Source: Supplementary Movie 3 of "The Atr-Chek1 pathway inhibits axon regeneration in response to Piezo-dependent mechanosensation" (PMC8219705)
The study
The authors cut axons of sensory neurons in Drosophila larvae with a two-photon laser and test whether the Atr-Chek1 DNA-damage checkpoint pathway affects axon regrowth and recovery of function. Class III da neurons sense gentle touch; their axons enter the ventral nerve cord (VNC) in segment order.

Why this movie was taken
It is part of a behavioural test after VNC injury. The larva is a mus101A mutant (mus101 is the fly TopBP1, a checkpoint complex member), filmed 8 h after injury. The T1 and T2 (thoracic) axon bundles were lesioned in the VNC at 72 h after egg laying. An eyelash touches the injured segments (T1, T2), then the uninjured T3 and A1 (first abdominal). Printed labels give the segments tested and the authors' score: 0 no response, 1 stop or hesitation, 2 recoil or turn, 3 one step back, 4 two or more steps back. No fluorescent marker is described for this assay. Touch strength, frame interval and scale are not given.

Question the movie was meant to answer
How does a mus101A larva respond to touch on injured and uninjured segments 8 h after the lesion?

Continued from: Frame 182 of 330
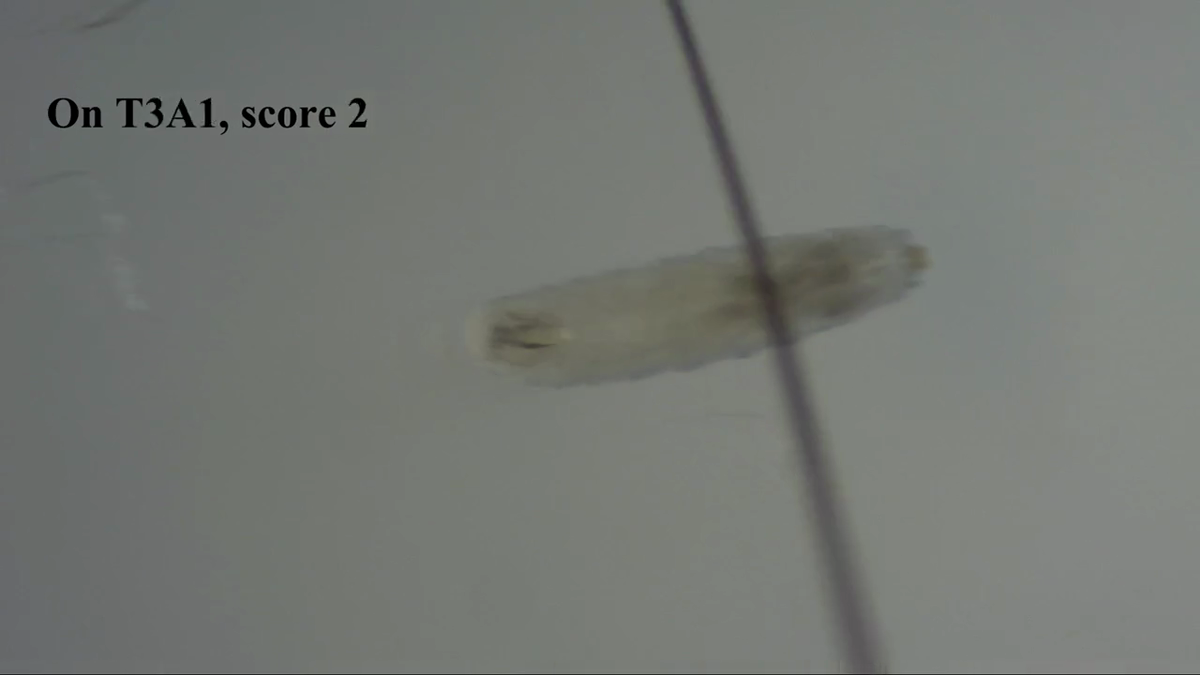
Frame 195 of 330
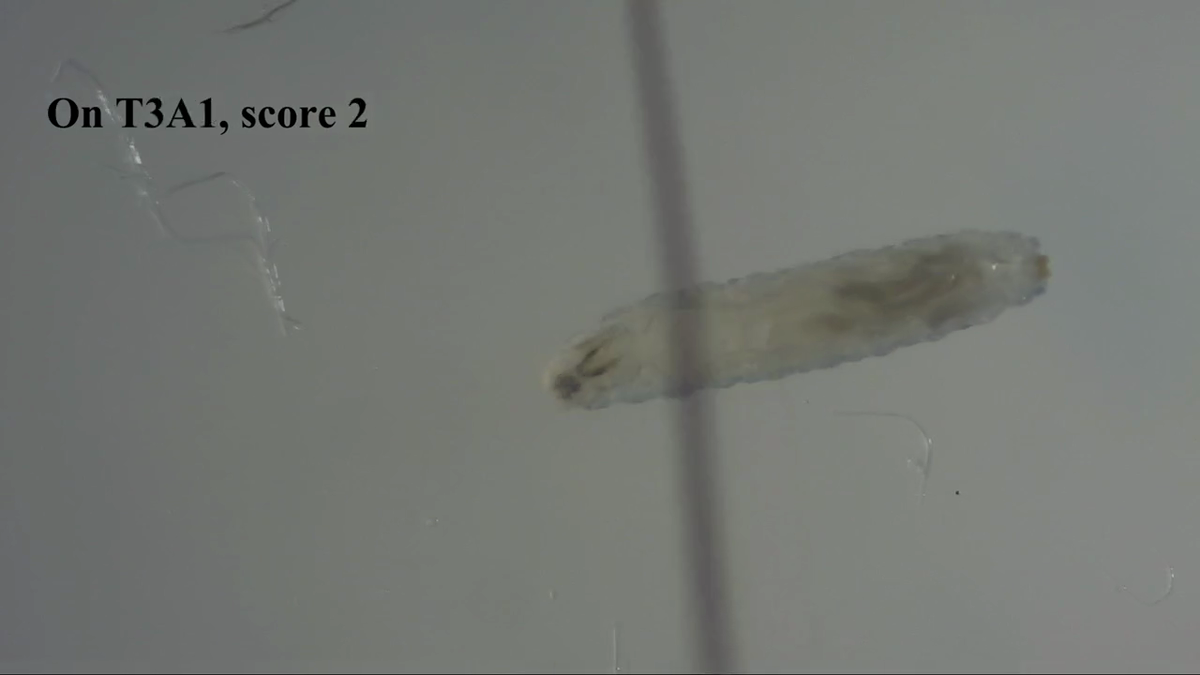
The larva resumes forward movement, so the stillness just before now looks like a lull between strides rather than a lasting touch-evoked stop. Its whole body again drifts tail-first in the view, but substrate debris drifts further. Measured against that debris, the head advances clearly and the tail only a little, so the body lengthens by about a tenth. The mouth hooks first move up to the head tip, then thrust out as the front narrows, and finally draw back slightly, as in the reach-and-grip cycle seen earlier.

The head also angles slightly to one side as it reaches. Such a bend could count as a turn, but here it resembles the steering or probing seen before touch.

The eyelash passes from the posterior abdomen to about a quarter of the body length behind the head, near T3/A1. It blurs while the larva sharpens, so it is probably still above the cuticle. The control touch on intact class III axons now seems imminent, but no response can yet be assigned to it.

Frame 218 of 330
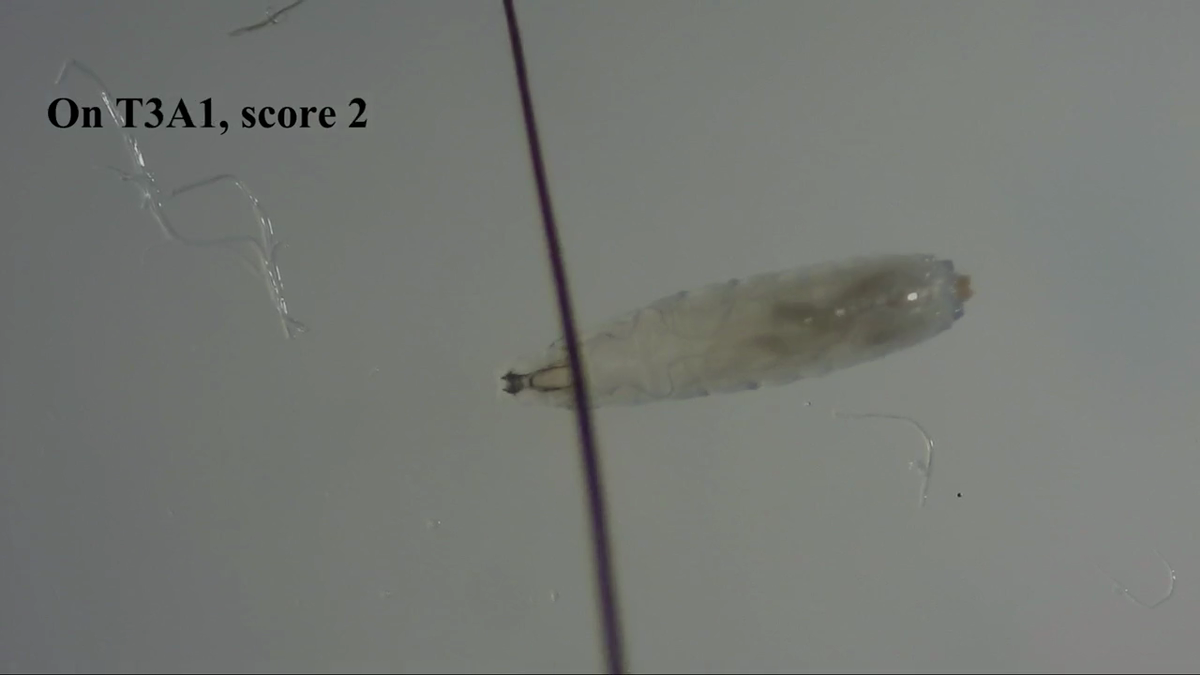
The larva makes another forward stride, and the T3/A1 control touch still has not happened. Instead of settling on T3/A1, as I expected, the eyelash moves forward over the pharyngeal skeleton, about 15% of the body length behind the head tip. It sharpens there but stays softer than the larva itself, so it is probably hovering above the cuticle. Any contact would fall mainly on T1/T2, whose axons were cut, so this pass may be the hair being positioned for the larva to crawl under.

The head first reaches out. The mouth hooks then draw in and the front rounds up while the hair comes nearer to focus, a coincidence that could suggest flinching. The tail, however, starts to advance and speeds up, shortening the body, and the hooks then thrust out past their earlier reach. That order fits the gripping phase and a forward wave better than recoil, though brief hesitation is possible. The head also straightens from its slight sideways bend, so that bend was probably steering. The score of 2 remains unexplained.

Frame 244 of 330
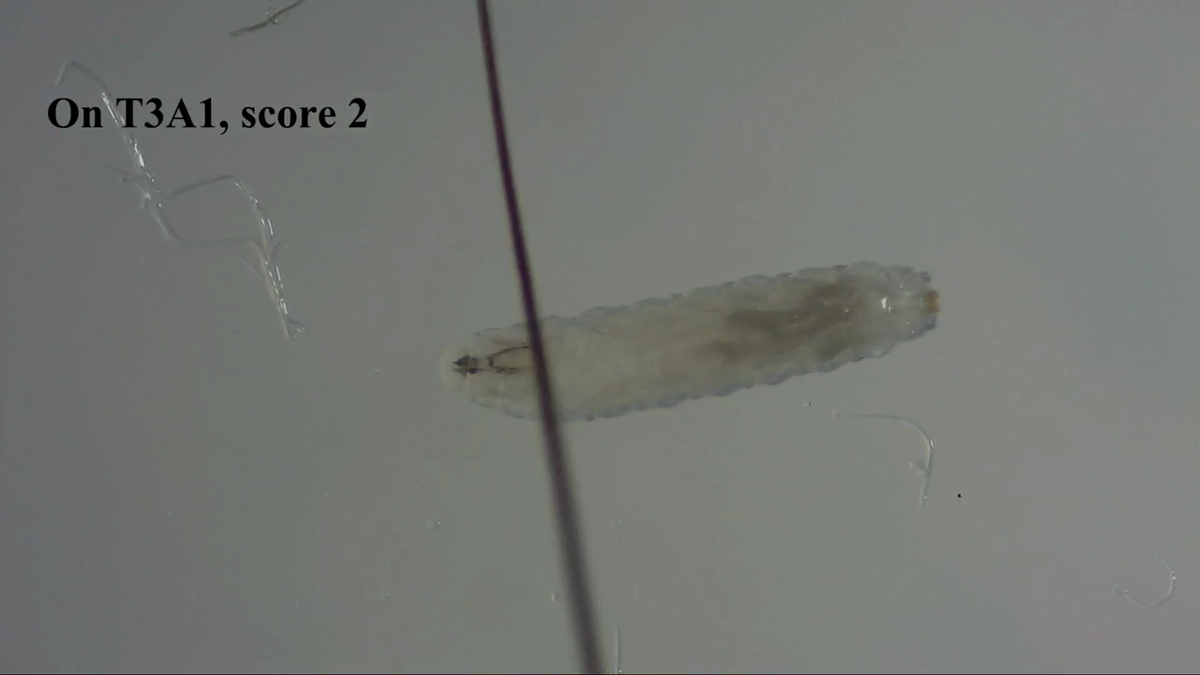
The larva completes the end of one forward stride and starts another, still showing no touch-evoked retreat. At first head and tail both stay in place while a glint on the cuticle runs steadily forward from the rear to the thorax, as it did before the cut. This fits a contraction wave passing through the segments better than a touch-evoked stop. The mouth hooks stay almost fixed relative to the substrate debris as the soft head tip pushes forward past them. Their apparent withdrawal is therefore probably the body sliding over gripping hooks, not a flinch. The tail then advances, and the hooks thrust quickly ahead as the next reach.

The eyelash stays over the pharyngeal skeleton until the head's late advance leaves it near the skeleton's rear, probably around T2/T3. One side of the hair blurs at the end, so it is likely being lifted or moved. Intact T3 axons may be about to be tested, but the score of 2 still has no matching recoil or turn.

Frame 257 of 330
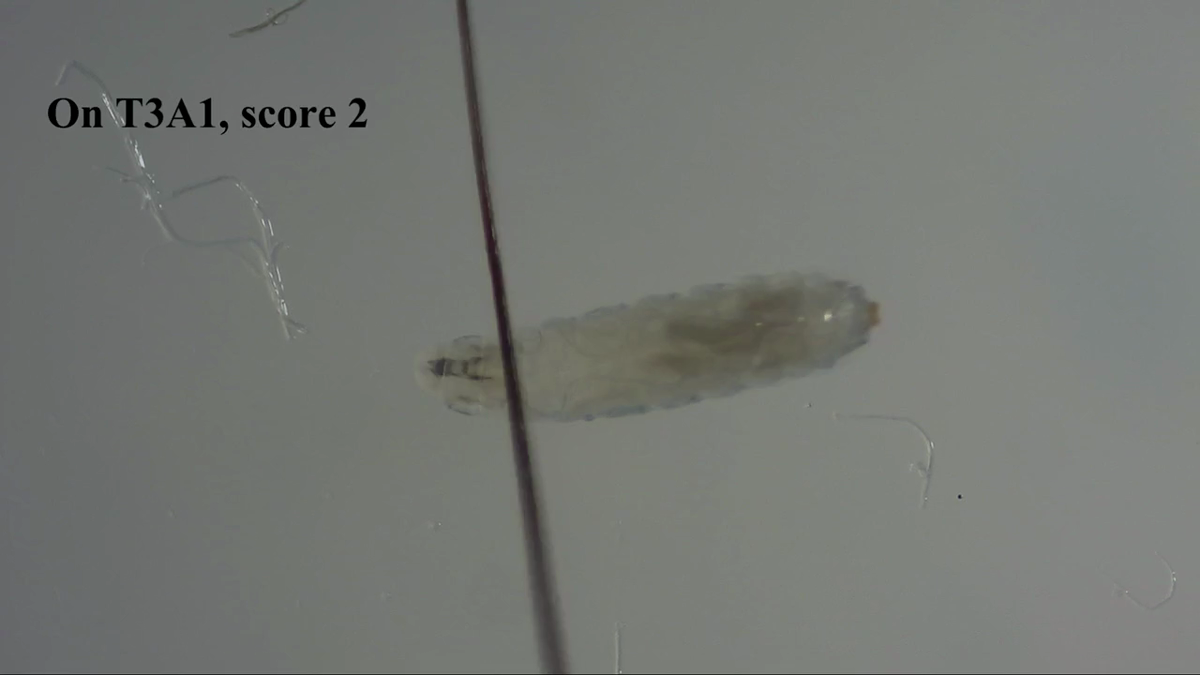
The larva continues its forward stride as the eyelash comes to lie behind the pharyngeal skeleton, near T3. The tail moves little for the first few frames and then advances by over a tenth of a body length. Meanwhile the head thrusts forward quickly, the mouth hooks pull back inside by about 5% of a body length, and the soft head tip retreats slightly against the stationary debris. The thorax rounds and folds, setting the head off from the body.

This withdrawal could be taken for the start of the recoil scored 2. However, the tail keeps advancing through it and the hooks hold their ground by the end. The same thrust and retraction, with the tail still coming forward, occurred when the hair lay softly focused over a more posterior part of the body under the T1/T2 label. It is therefore most likely the gripping phase, and forward crawling is not overridden.

The hair swings in and out of focus: it is fairly sharp as the head thrusts past, blurs heavily during the retraction, and sharpens again at the end. It was thus probably lifted while the front drew back, which makes touch an unlikely cause. Firm contact on T3, with its intact axons, may only now be starting.

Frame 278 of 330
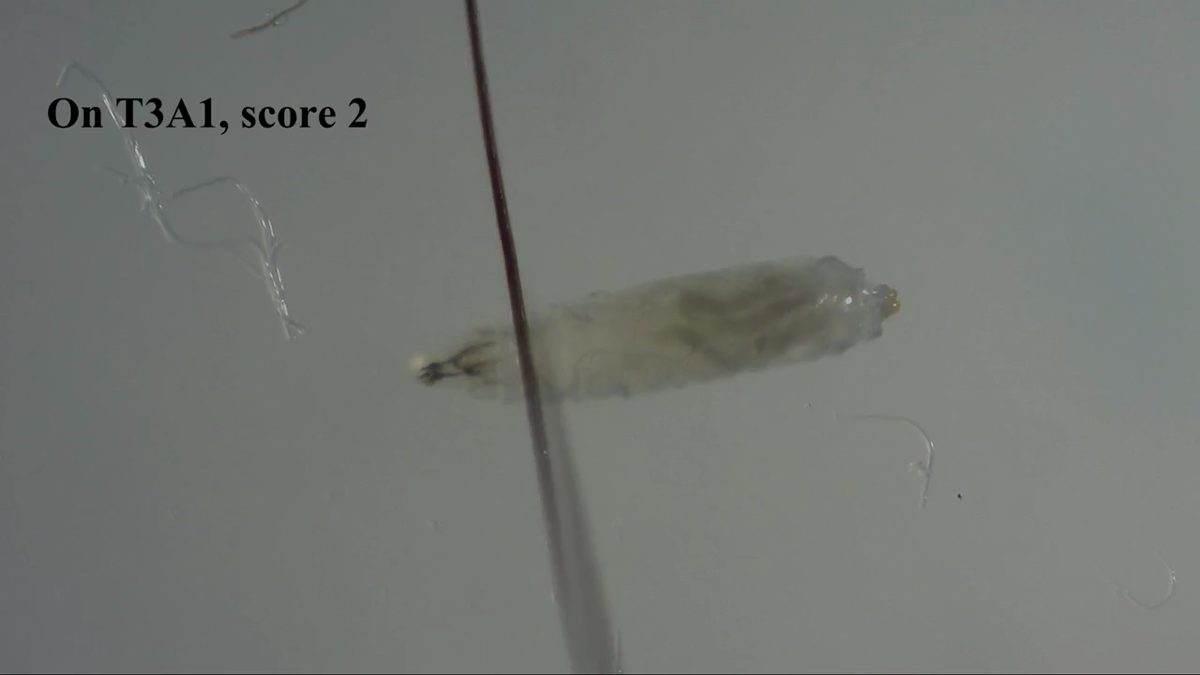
The larva abandons its forward stride and backs away from touch, a match for the authors' score of 2. The hooks first finish one more reach while the eyelash settles across the body about a quarter of its length behind the head, near T3. The hair comes into the same sharp focus as the larva, and growing glints on the cuticle beside it suggest it is pressing in. Within a few frames the tail stops advancing and slips backward, about 6–7% of a body length by the end. The hooks follow slightly later and by less, about 4–5%, so the body lengthens a little. In earlier strides the tail held its place at this stage while a wave ran forward; here the freshly shortened rear re-extends instead, so the forward wave was probably cut short.

The head angles to one side, and the pharyngeal skeleton begins to turn from a symmetric view to an oblique one, so the animal is also rolling slightly.

The hair stays nearly in place until its lower part blurs at the end, so it has not dragged the tail back. Class III neurons are needed for eyelash-evoked backward responses in other work (PMC7605633); here intact T3 axons probably carry the signal into the VNC. This weakens a general mutant defect as the reason for silence at T1/T2, although the press may be firmer here.

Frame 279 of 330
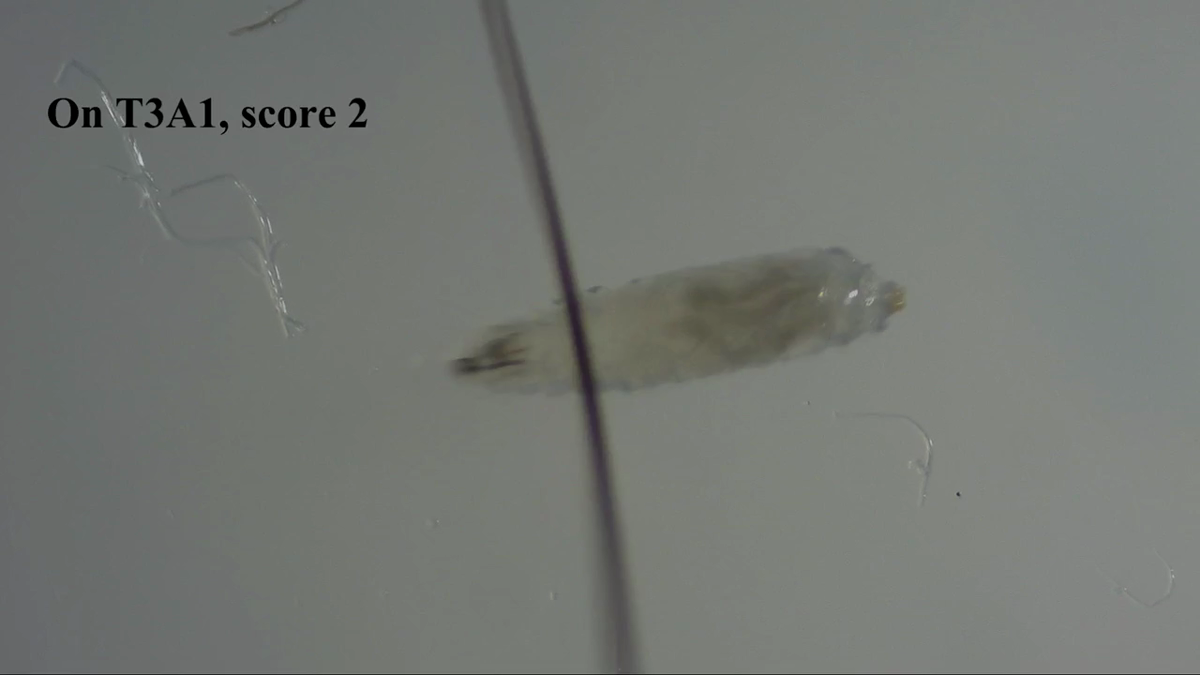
The larva snaps its front end backward, strengthening the case for a recoil behind the score of 2. In this single step the mouth hooks retreat by about 8% of a body length against almost stationary debris, while the tail, already slipping back slowly, adds only 1–2%. The body therefore shortens at the front, as expected if head and thoracic muscles contract. Forward strides shortened the body mostly by tail advance, which is absent here. In other work, larvae touched gently at the front typically withdraw quickly by contracting their anterior segments (PMC3514245). The head is blurred by its own speed, and the pharyngeal skeleton is seen obliquely, so the slight roll persists.

Intact T3/A1 class III input probably drives this withdrawal through the VNC. The snap coincides with the eyelash losing focus and moving tailward by more than the head does, so the hair is being lifted. The hair may have pinned the thorax until then and released a contraction that was already under way, or it may have dragged the cuticle briefly; the movie cannot separate these. The step is one interval between distinct images, because the frames just before repeat an earlier image, so the true speed is uncertain.

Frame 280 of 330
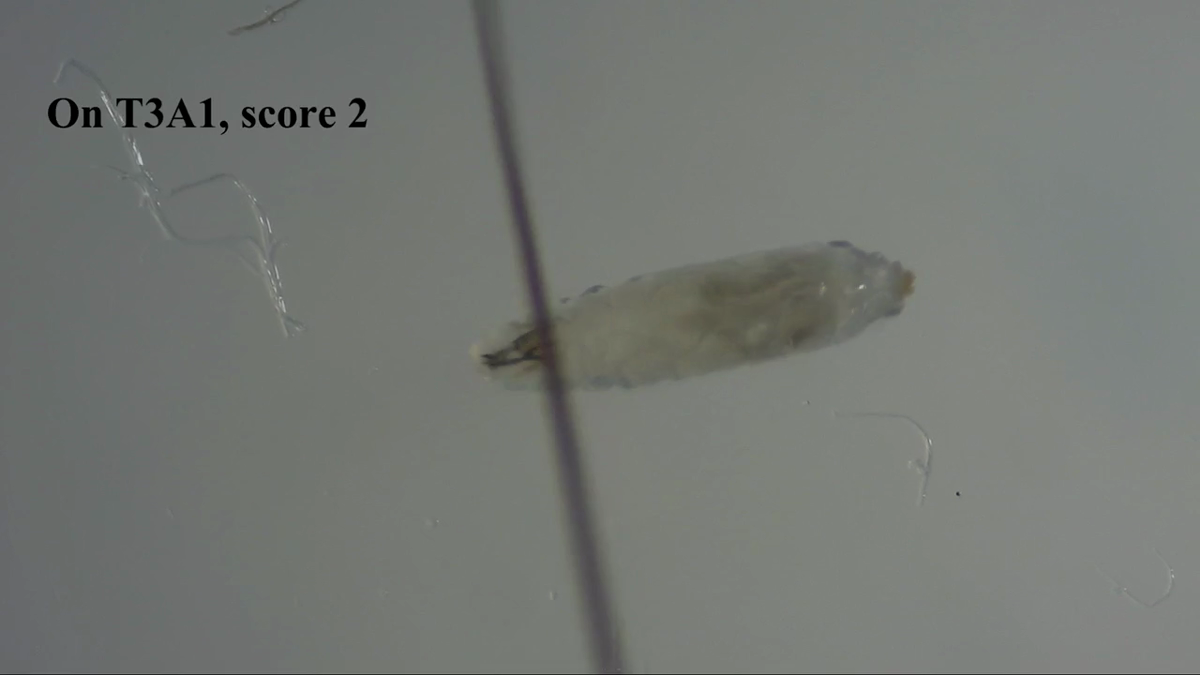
The larva is still recoiling, most strongly at its front end. Against stationary debris the mouth hooks retreat by a further 5–6% of a body length, and the tail by almost 3%, about twice its previous step. Head and thoracic muscles are therefore probably still contracting, while the rear joins the retreat. The hooks also sit inside the head, so the soft tip again protrudes ahead of them.

The pharyngeal skeleton is sharp again and clearly oblique, and a dark part of the gut has come into view along one flank. The body has thus rolled partly about its long axis, and the slight roll seen earlier has grown. Twisting by asymmetric body-wall contraction could produce this, but so could the hair pushing or tugging sideways as it left.

The eyelash now moves headward, opposite to the retreating head, and is blurred as if lifted. Dragging, which I raised last time, cannot explain this part of the recoil. The withdrawal continuing as the hair leaves T3 fits a motor response that outlasts contact, probably started by intact T3/A1 class III input.

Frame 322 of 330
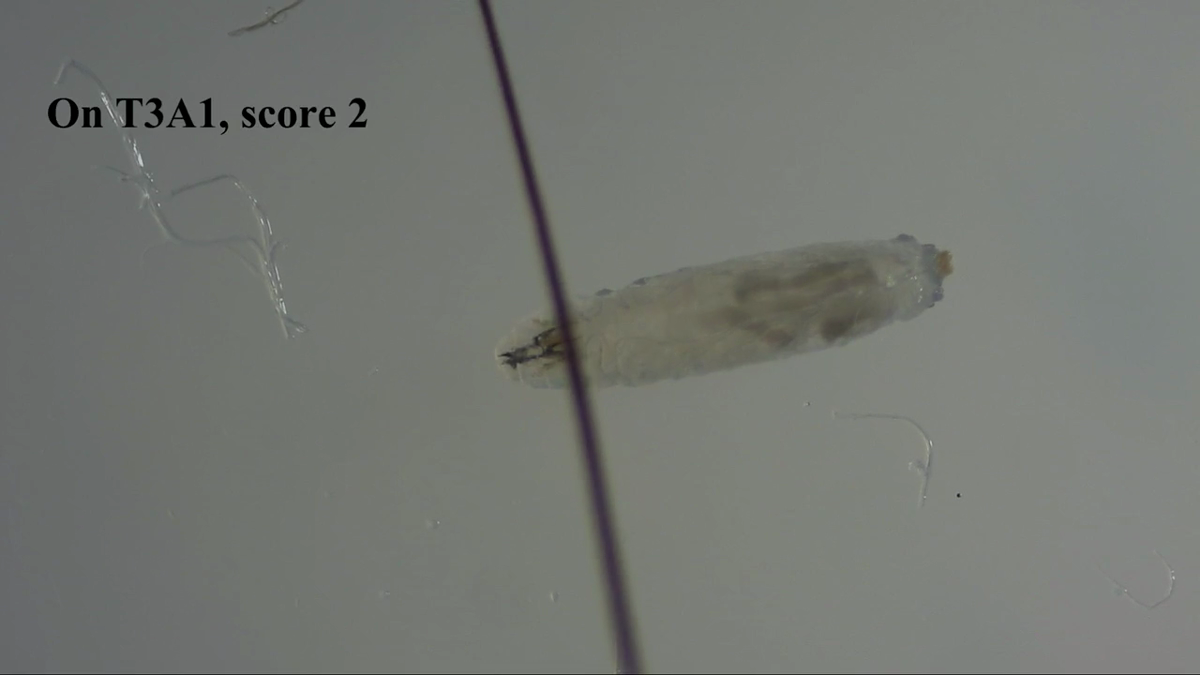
The larva finishes its retreat from the rear and then stops. Against stationary debris, the head makes its small remaining withdrawal, about 4% of a body length, early. The tail keeps moving back for about twenty frames, by 8–9%, so the body lengthens as the rear re-extends. Since the tail turned backward under the hair, it has given back about a fifth of a body length, nearly all it had gained in the last forward stride. Because the tail started back before the head snapped in, this does not follow the simple head-to-tail order of a backward crawling wave. More probably, the rear relaxed out of an interrupted forward stride while the front contracted. The authors scored a recoil, not a step back, which agrees.

The eyelash drifts tailward less than the tail and stays out of focus throughout, so it is probably above the cuticle and not dragging the animal.

Head, mouth hooks and tail then stay put from shortly after frame 300, and the body keeps its rolled posture. In earlier strides the hooks kept moving or glints ran forward while the tail stood still, so this is a deeper pause. Intact T3/A1 input has probably left forward motor output suppressed after contact ended, though an ordinary pause could also explain the stillness.

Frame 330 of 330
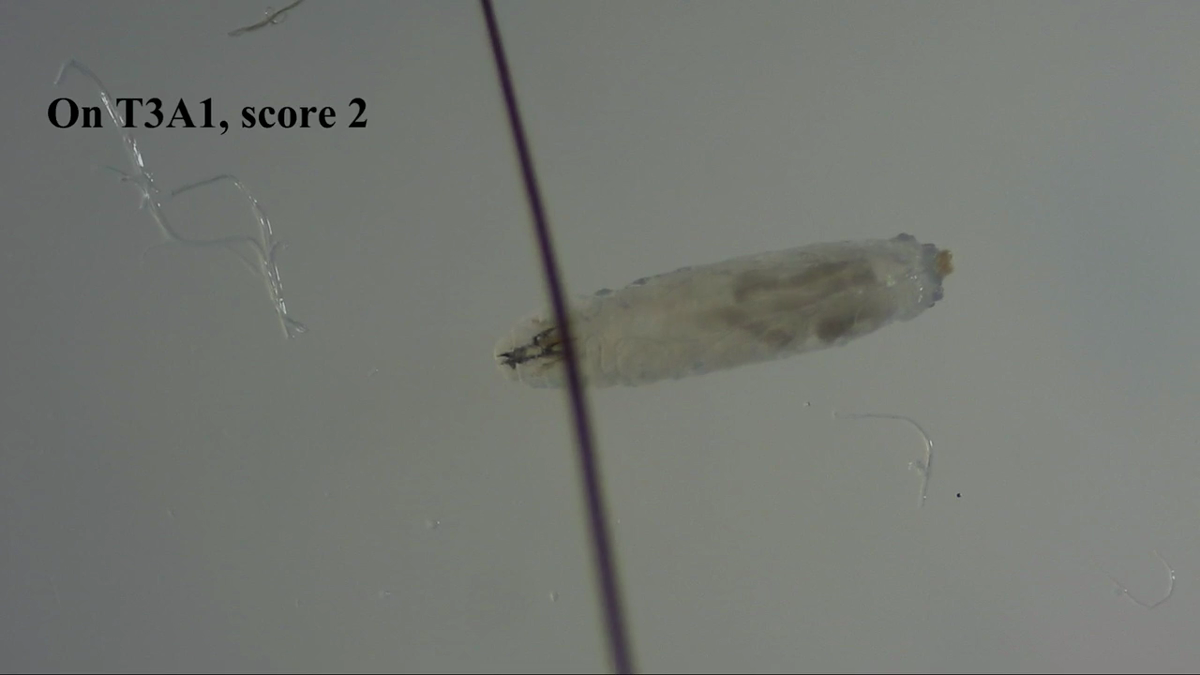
The larva stays motionless to the end, so its forward crawling has not restarted after the recoil. Head, mouth hooks and tail all hold their places against the debris, the gut does not visibly shift, and the body remains partly rolled. The eyelash swings slightly, so this is a genuine pause rather than a frozen picture. The stillness has now lasted over twenty-five frames, longer than the tail's standstill within any earlier stride whose length can be followed. The hair still crosses the rear of the pharyngeal skeleton but is out of the larva's focus, probably hovering, so the lack of a further withdrawal says nothing new about T1/T2.

Touch entering through intact T3/A1 axons has probably left the crawling circuits suppressed; an ordinary pause remains possible because the movie stops before strides return.

Overall, this larva crawls on through T1/T2 contact but recoils near T3, as expected if class III signals from the lesioned segments fail to enter the VNC. Touch strength was not controlled, which weakens the comparison, and one test at 8 h cannot show whether losing mus101 changes regrowth or recovery.

